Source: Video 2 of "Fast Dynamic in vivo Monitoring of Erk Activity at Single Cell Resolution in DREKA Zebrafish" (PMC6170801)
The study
The authors bring a kinase translocation reporter for Erk (ERK-KTR-Clover) into zebrafish and test whether it can be used to follow Erk activity in single cells of living embryos.

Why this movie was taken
It is part of the first tests of the reporter's time resolution, in otherwise untreated embryos injected with the reporter DNA under the ubiquitin promoter, so only some cells express it. The cells of interest are skin epithelial cells; white arrows mark dividing cells. Green is the mClover-tagged reporter. It is designed to sit mainly in the nucleus when Erk is inactive and to move to the cytoplasm, leaving the nucleus darker, when Erk is active. No separate nuclear marker is shown. Single panel; each frame is a maximum projection of a confocal z-stack (40x objective), about 1 min apart. The printed clock runs from 0 to about 2 h 43 min; the caption gives the embryo age as about 24 to 32 hpf. Scale bar 25 µm.

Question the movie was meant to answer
Where is the reporter within skin cells over time, and does its distribution change when a cell divides?

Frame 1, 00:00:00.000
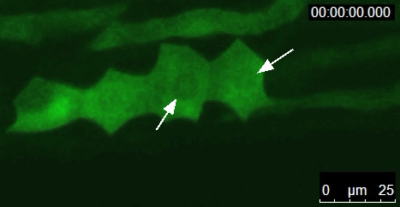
A patch of embryonic skin epithelium is reporting its own Erk signalling, cell by cell. Growth factor receptors drive Ras, Raf and Mek to activate Erk. In the kinase translocation reporter design, active Erk binds a docking site and phosphorylates the probe, weakening its nuclear import signal and favouring export, while phosphatases reverse this. The nuclear-to-cytoplasmic ratio of ERK-KTR-Clover can therefore follow kinase activity over minutes, without new protein synthesis. Because the injected DNA is inherited mosaically, about four joined epithelial cells express it strongly here; their pointed corners and scalloped outer edges probably mark contacts with unlabelled neighbours. The long fluorescent cells alongside are probably muscle fibres beneath the skin.

The epithelial cells are flat and spread, with no rounding or furrow, so neither arrowed cell is visibly dividing yet. The arrowed cell in the middle of the row has a slightly dimmer oval, probably its nucleus, which suggests modest reporter export and some Erk activity. The other arrowed cell, at the row's end, is nearly even. The cell at the opposite end differs: a compact bright oval, about 7 by 9 µm, is probably a nucleus holding reporter, so its Erk looks low. The larger dim area beside that oval reaches the cell's outer corners and is too broad for a nucleus; it is probably a thin lobe or a weakly expressing neighbour. With no nuclear marker and cytoplasm projected over each nucleus, these readings are tentative. Division will complicate them further: once the nuclear envelope opens, reporter mixing no longer measures Erk.

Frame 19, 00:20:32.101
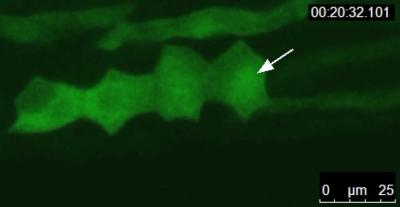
Two cells are entering mitosis in turn while a third, undivided cell appears to switch Erk on. The mid-row cell keeps a dim nucleus until about 11 min; the reporter then fills it within a minute or two, forms a compact bright nucleus-sized patch at 13:41 and spreads more diffusely by 14:50. The end cell's nucleus becomes clearly dim at about 15 to 19 min and is abruptly bright at 20:32.

Nuclear envelope breakdown would explain the filling and spreading, but mixing alone should only even out the signal. The compact peak fits a brief burst of import as Erk falls just before the envelope opens: in zebrafish blastulae, a modified Erk reporter returns to nuclei 2 to 3 min before mitosis, with loss of phospho-Erk [PMC7615346]. Cell thickening and exclusion of organelles from the spindle region probably add to the brightness that remains. Neither cell shows a furrow, and both keep their pointed corners, so neighbour contacts probably persist.

The unarrowed cell at the opposite end does the reverse. Its bright nuclear oval fades from about 11 min, matches the cytoplasm at about 16 min and is a dim oval in the same place by 20:32; the nuclear-to-cytoplasmic ratio falls from about 1.4 to 0.8. This gradual export over roughly 10 min, without division, is what an Erk activation would produce.

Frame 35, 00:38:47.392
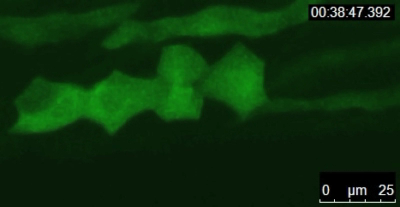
The mid-row cell is now in cytokinesis, confirming that its earlier reporter filling marked mitotic entry. Its reporter stays diffuse until a faint line and side notch appear at about 35 min, and by 38:47 a furrow pinches it into two daughters. So roughly 20 min or more of mitosis precedes a cleavage of a few minutes, as expected if an actomyosin ring contracts once chromosomes separate. The furrow crosses the cell's long axis, so both daughters stay within the sheet. Neither shows a dim nucleus yet. The lower is brighter, probably because it is thicker rather than different in Erk activity.

The end cell, which entered later, peaks at about 21:40 and then falls by roughly a tenth as its bright centre broadens, with no furrow. The short peak fits imported reporter escaping when the envelope opens; the lasting bright centre fits mixing in a thicker cell body.

The two undivided cells now show dim nuclei together. The far-end cell's nuclear-to-cytoplasmic ratio bottoms at about 0.75 around 24 to 30 min and returns to about 0.9 by 37 min. Its neighbour drops from about 0.9 to 0.75 at 22 to 24 min and recovers over a similar time. These are probably overlapping Erk pulses, with the far-end cell leading by several minutes. A signal passing between them or one shared stimulus could do this; two cells cannot tell.

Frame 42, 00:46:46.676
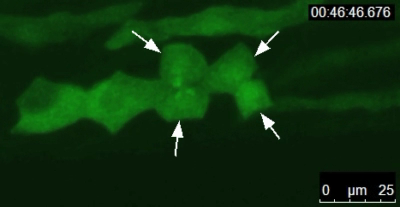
The end cell now completes the same programme as the mid-row cell. It stays undivided with a bright centre past 41 min, notches by about 43 to 44 min and is split into two arrowed daughters by 46:46. Its furrow begins roughly 23 min after its centre was first seen bright, close to the mid-row cell's interval, so reporter filling looks like a repeatable sign of mitosis. The notch deepens mainly from the outer flank; one-sided ring closure is known in other epithelia, where neighbour contacts resist it unevenly. The smaller, brighter daughter is probably thicker.

The mid-row daughters are re-spreading: the lower one broadens and dims, supporting the thickness explanation. Small bright patches persist on both sides of their new boundary. They look too small for whole nuclei and may be cytoplasm gathered around the closing bridge, though compact re-forming nuclei cannot be excluded.

No daughter has a clear dim nucleus, so Erk remains unreadable there. The undivided far-end cell's nucleus has nearly merged with its cytoplasm, at a ratio of about 0.95, so the earlier export is being undone and its Erk activity is probably falling back.

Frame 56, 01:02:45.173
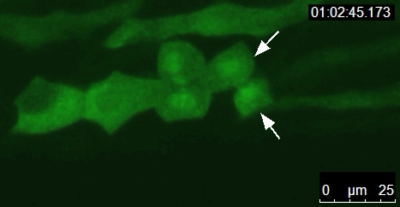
All four daughters are now gathering reporter in compact central ovals, most likely their rebuilt nuclei. In the mid-row pair, a diffuse brightening from about 55 min sharpens into clear ovals by 60 to 63 min, some 20 min after cleavage. The end-cell daughters develop similar bright centres over the same period, more distinctly in the larger one. Once envelopes and pores re-form, import can concentrate the dephosphorylated probe, so this points to low Erk activity after division. Thickness alone explains it poorly, since the mid-row daughters are already spread and the ovals are sharply localised. Cdk1 also acts on the unmodified Erk reporter in zebrafish embryos [PMC7615346], so its shutdown may contribute.

In the upper mid-row daughter, the boundary patch fades while the oval forms farther away, so that patch was not its nucleus.

The undivided far-end cell is also taking reporter back into its nucleus: the region that was dim at 24 to 30 min is slightly brighter than the cytoplasm from about 55 min, with a ratio of about 1.1. Nuclear accumulation is therefore not unique to new daughters. Here it looks like Erk decaying after an interphase pulse, a slower change than the daughters' refilling. The neighbour between them keeps only a faintly dim nucleus, so the change is not uniform across the sheet.

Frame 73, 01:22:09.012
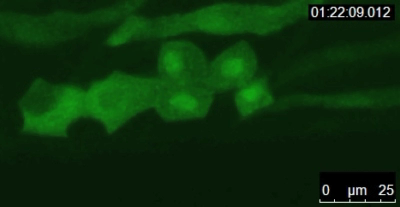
The four daughters hold and sharpen their nuclear reporter, so import is outpacing export well after cleavage. Bright ovals stay put for nearly 20 min and gain crisper edges while the surrounding cytoplasm looks dimmer, which fits redistribution of existing probe. The steadiness favours sustained low Erk activity in early interphase over a brief after-effect of mitosis, although newly built nuclei might also export slowly. The smallest end-cell daughter remains hardest to judge, since its whole body is bright. The patches at the mid-row boundary fade and are nearly gone by 82 min, consistent with bridge-associated cytoplasm dispersing and not with nuclei.

The undivided far-end cell has a gently bright nucleus, with a ratio near 1.2, while its neighbour's stays faintly dim, so two touching cells differ in apparent Erk activity. Their shared lower border is remodelled at the same time. From about 72 min the far-end cell grows a new sharp corner, and a smooth, round indentation about 14 µm wide is distinct by 82 min. An unlabelled neighbour may be rounding up, or may just have divided so that the labelled cell is drawn toward its new junction; an extruding cell is also possible. Neither indented cell shows an abrupt reporter shift.

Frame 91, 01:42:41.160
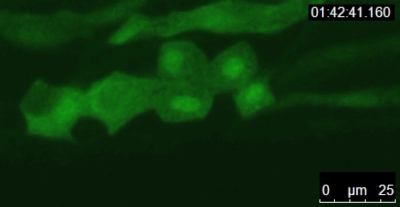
The four daughters keep their reporter in the nucleus about an hour after cleavage, with no return to the dim or weakly contrasted nuclei their mothers had. Such a long plateau makes a brief after-effect of mitosis less likely and favours low Erk activity in early interphase, although lasting differences in nuclear transport remain possible. All four nuclei are close to twice as bright as the surrounding cytoplasm, and even the smallest daughter has a recognisable bright nucleus within its bright body. This persistence need not be universal: in zebrafish vessel sprouts, the leading daughter soon regains Erk activity while the trailing one stays nuclear [PMC8175085].

The far-end cell's nucleus also stays bright, more gently, at a ratio of about 1.2 to 1.3, so it too seems to be in a low-Erk phase. Only the cell between it and the mid-row daughters keeps a faintly dim nucleus, so the sheet still holds two reporter states side by side, but they do not simply separate divided from undivided cells.

The round indentation between these two cells persists and narrows slightly, while the far-end cell's lower edge shifts and faint signal extends beneath the dent. After nearly 30 min, mitotic rounding is still plausible, but the labelled cells divided without such rounding. A newly divided neighbour, or an extruding or otherwise rounded cell, deserves equal weight.

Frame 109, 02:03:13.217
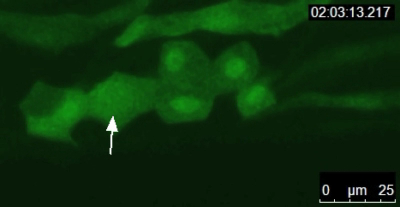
The neighbour beside the mid-row daughters, which is now arrowed, is probably entering mitosis. Its faintly dim nucleus looks rounder and better defined from about 1:58 to 2:01 and is still present at 2:02. By 2:03:13 the disc is gone and the reporter is even across the cell body. Loss of the dim nucleus within about a minute, as abrupt as in both earlier divisions, fits nuclear envelope breakdown or a sudden burst of import just before it. There is no bright centre or furrow yet, so division is not confirmed. A rapid interphase Erk drop remains an alternative, although refilling of the far-end cell's nucleus earlier took tens of minutes.

The sharper disc beforehand is a small change. It could reflect an Erk rise, Cdk1 acting on the probe, or a nucleus rounding up and displacing more cytoplasm in the projection.

The four daughters retain nuclear reporter about 75 to 85 min after cleavage, and the far-end cell keeps its bright nucleus, so this new transition is confined to one cell. The round indentation also persists, now 40 min after it was sharp, which makes ordinary mitotic rounding there less likely.

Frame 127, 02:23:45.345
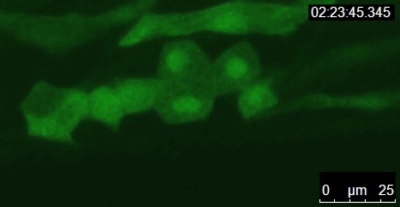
The arrowed neighbour has now cleaved, so its sudden loss of the dim nucleus was mitotic entry rather than an interphase Erk drop. One minute after the reporter evened out, at 2:04:22, a compact bright patch fills the nuclear region, and by 2:05:30 it dims and spreads. All three dividing cells therefore show the same one- to two-minute peak. That fits reporter imported as Erk falls at mitotic entry, then released when the envelope opens. The broader central brightness that lasts until cleavage probably reflects a thicker cell body or organelle exclusion around the spindle. The cell is still whole at 2:20:20, is notched by 2:22:36 and is two lobes at 2:23:45, about 20 min after filling.

The upper flank has drawn inward while the lower corner stays pointed and remains with one daughter, suggesting uneven pulling against neighbour contacts. Neither new daughter shows a distinct nucleus, so Erk is unreadable there.

The touching far-end cell meanwhile loses its nuclear reporter again. Its bright oval fades from about 2:12, and by 2:19 a dim oval occupies the same region; the ratio falls from about 1.25 to 0.8. This repeats its earlier export, so a second Erk pulse is likely. It begins while its neighbour is in mitosis, which may be coincidence. The earlier four daughters keep nuclear reporter more than 95 min after cleavage, so the pulse does not spread to them. The dent persists.

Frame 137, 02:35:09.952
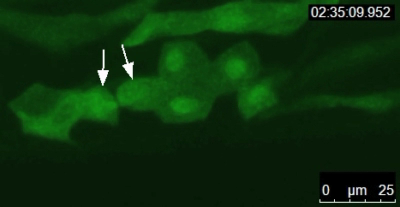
The newest division is finishing its fast phase: the furrow pinches the arrowed cell to a narrow neck within about 3 min, and the daughters then stay joined at little more than a point through 2:35. Slow abscission of a midbody bridge would fit, though their cytoplasmic continuity cannot be judged here. A small bright patch forms beside the cleft in the daughter nearer the far-end cell. It resembles the earlier boundary patches and is probably bridge-side cytoplasm rather than a nucleus.

Both daughters dim gently, consistent with re-spreading and thinning. Neither has a convincing nuclear oval about 11 min after cleavage. The earlier daughters needed some 20 min, so rebuilt envelopes may not yet have concentrated the probe. The older four still hold nuclear reporter nearly two hours after division.

The far-end cell's nucleus partly refills, to a ratio of about 0.95 at 2:30, then is clearly dim again at 2:34 to 2:35, near 0.77. That could be a brief dip and return of Erk activity, although the region is changing shape. Over 2:28 to 2:35 the outer corner of the dim lobe beside it extends by about 4 µm. Erk promotes protrusion in other migrating cells, but simple spreading as its neighbour narrows is as likely, and the lobe may belong to a weakly expressing cell.

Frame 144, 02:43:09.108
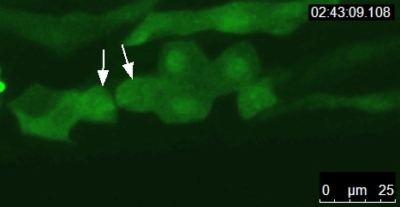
The newest daughters settle without yet concentrating reporter in nuclei. About 19 min after cleavage they still meet at a narrow cleft, their bodies broadly even, and the patch beside the cleft softens, as expected if bridge-side cytoplasm is dispersing. Recording ends near the time the earlier daughters formed ovals, so this division neither confirms nor contradicts post-mitotic nuclear accumulation.

The four older daughters keep nuclear ovals about two hours after division, but three of them, both end-cell daughters and the lower mid-row one, lose contrast within the last 5 min. The upper mid-row daughter does not. Cell-by-cell export as Erk recovers could do this, and the losses are slightly staggered. However, the drops are abrupt and come as the tip of the underlying fibre brightens, so a local focus shift is at least as likely.

The far-end cell holds its nucleus dim through the end, at a ratio of about 0.75, roughly half an hour after reporter began to leave it. Its Erk activity therefore probably remains raised while most older daughters still look inactive. The broad dim lobe next to it stays as faint as ever, showing no sign of following the nucleus's changes.

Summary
Skin epithelial cells divide within the sheet and, separately, change their Erk reporter without dividing. Active Erk phosphorylates ERK-KTR-Clover and favours its export; dephosphorylation lets it return to the nucleus.

Three cells divide. Reporter abruptly fills a dim nuclear region in the mid-row cell at about 12 to 14 min, in the end cell at 20:32 and in their neighbour at 2:03 to 2:04. Each shows a one- to two-minute peak that then spreads, probably import just before the envelope opens. Furrows follow 20 to 23 min later, and both daughters stay in the sheet. The first four daughters concentrate reporter in probable nuclei by about 1:03 and hold it for about two hours; three lose some contrast in the last 5 min, possibly through focus. The newest pair shows no clear nuclear accumulation by 2:43.

The far-end cell never divides. Its nucleus is bright at first, dim by 20 min, gently bright again from about 55 min, and dim once more from about 2:18 to the end, with a partial recovery near 2:30. The broad dim area beside it is not its nucleus.

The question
The movie answers most of it. Reporter distribution changes around division: dim or weakly contrasted nuclei, a brief bright filling, mixed reporter during mitosis, then bright nuclei in all four older daughters. The third division repeats entry and cleavage, but recording ends too early to test the nuclear phase.

Nuclear accumulation is not unique to division. The far-end cell swings between ratios of about 1.4 and 0.75, and its neighbour dips from 0.9 to 0.75 around 24 to 30 min. So the reporter follows changes within single interphase cells over about 10 min, at about one-minute sampling.

Whether Erk itself switches at division is unresolved here. A fall at mitotic entry fits other zebrafish work, where phospho-Erk is lost too, but Cdk1 can act on the unmodified reporter [PMC7615346], and mixing during mitosis cannot report Erk. There is no nuclear marker, control reporter or Mek inhibition in this movie, and only three divisions.

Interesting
First, the far-end cell exports reporter twice, about two hours apart, and its neighbour's dim phase overlaps the first, starting several minutes later. These are probably Erk pulses, perhaps passed between cells. Cultured human keratinocytes show Erk pulses averaging about 15 min [PMC7395546]. I am confident of the translocation, moderately of Erk as cause, and unsure of spread. Image a larger labelled patch with a nuclear marker, with and without Mek or EGF receptor inhibition.

Second, the daughters' nuclear state lasts about two hours, longer than the far-end cell's recovery between pulses is needed to explain. It could be a low-Erk period in early interphase. I am confident of the accumulation, moderately of low Erk. Test it with a phosphorylation-dead reporter, phospho-Erk staining and longer imaging.

Third, the brief peak at mitotic entry recurs in all three divisions. It could be an Erk drop just before envelope opening, or mixing in a thick, organelle-poor region. Confidence is moderate. Use a Cdk1-insensitive reporter, a nuclear envelope marker and faster z-stacks. A round dent from about 1:12 beside the far-end cell remains unexplained; labelling all membranes would show whether a neighbour divided or was extruded.

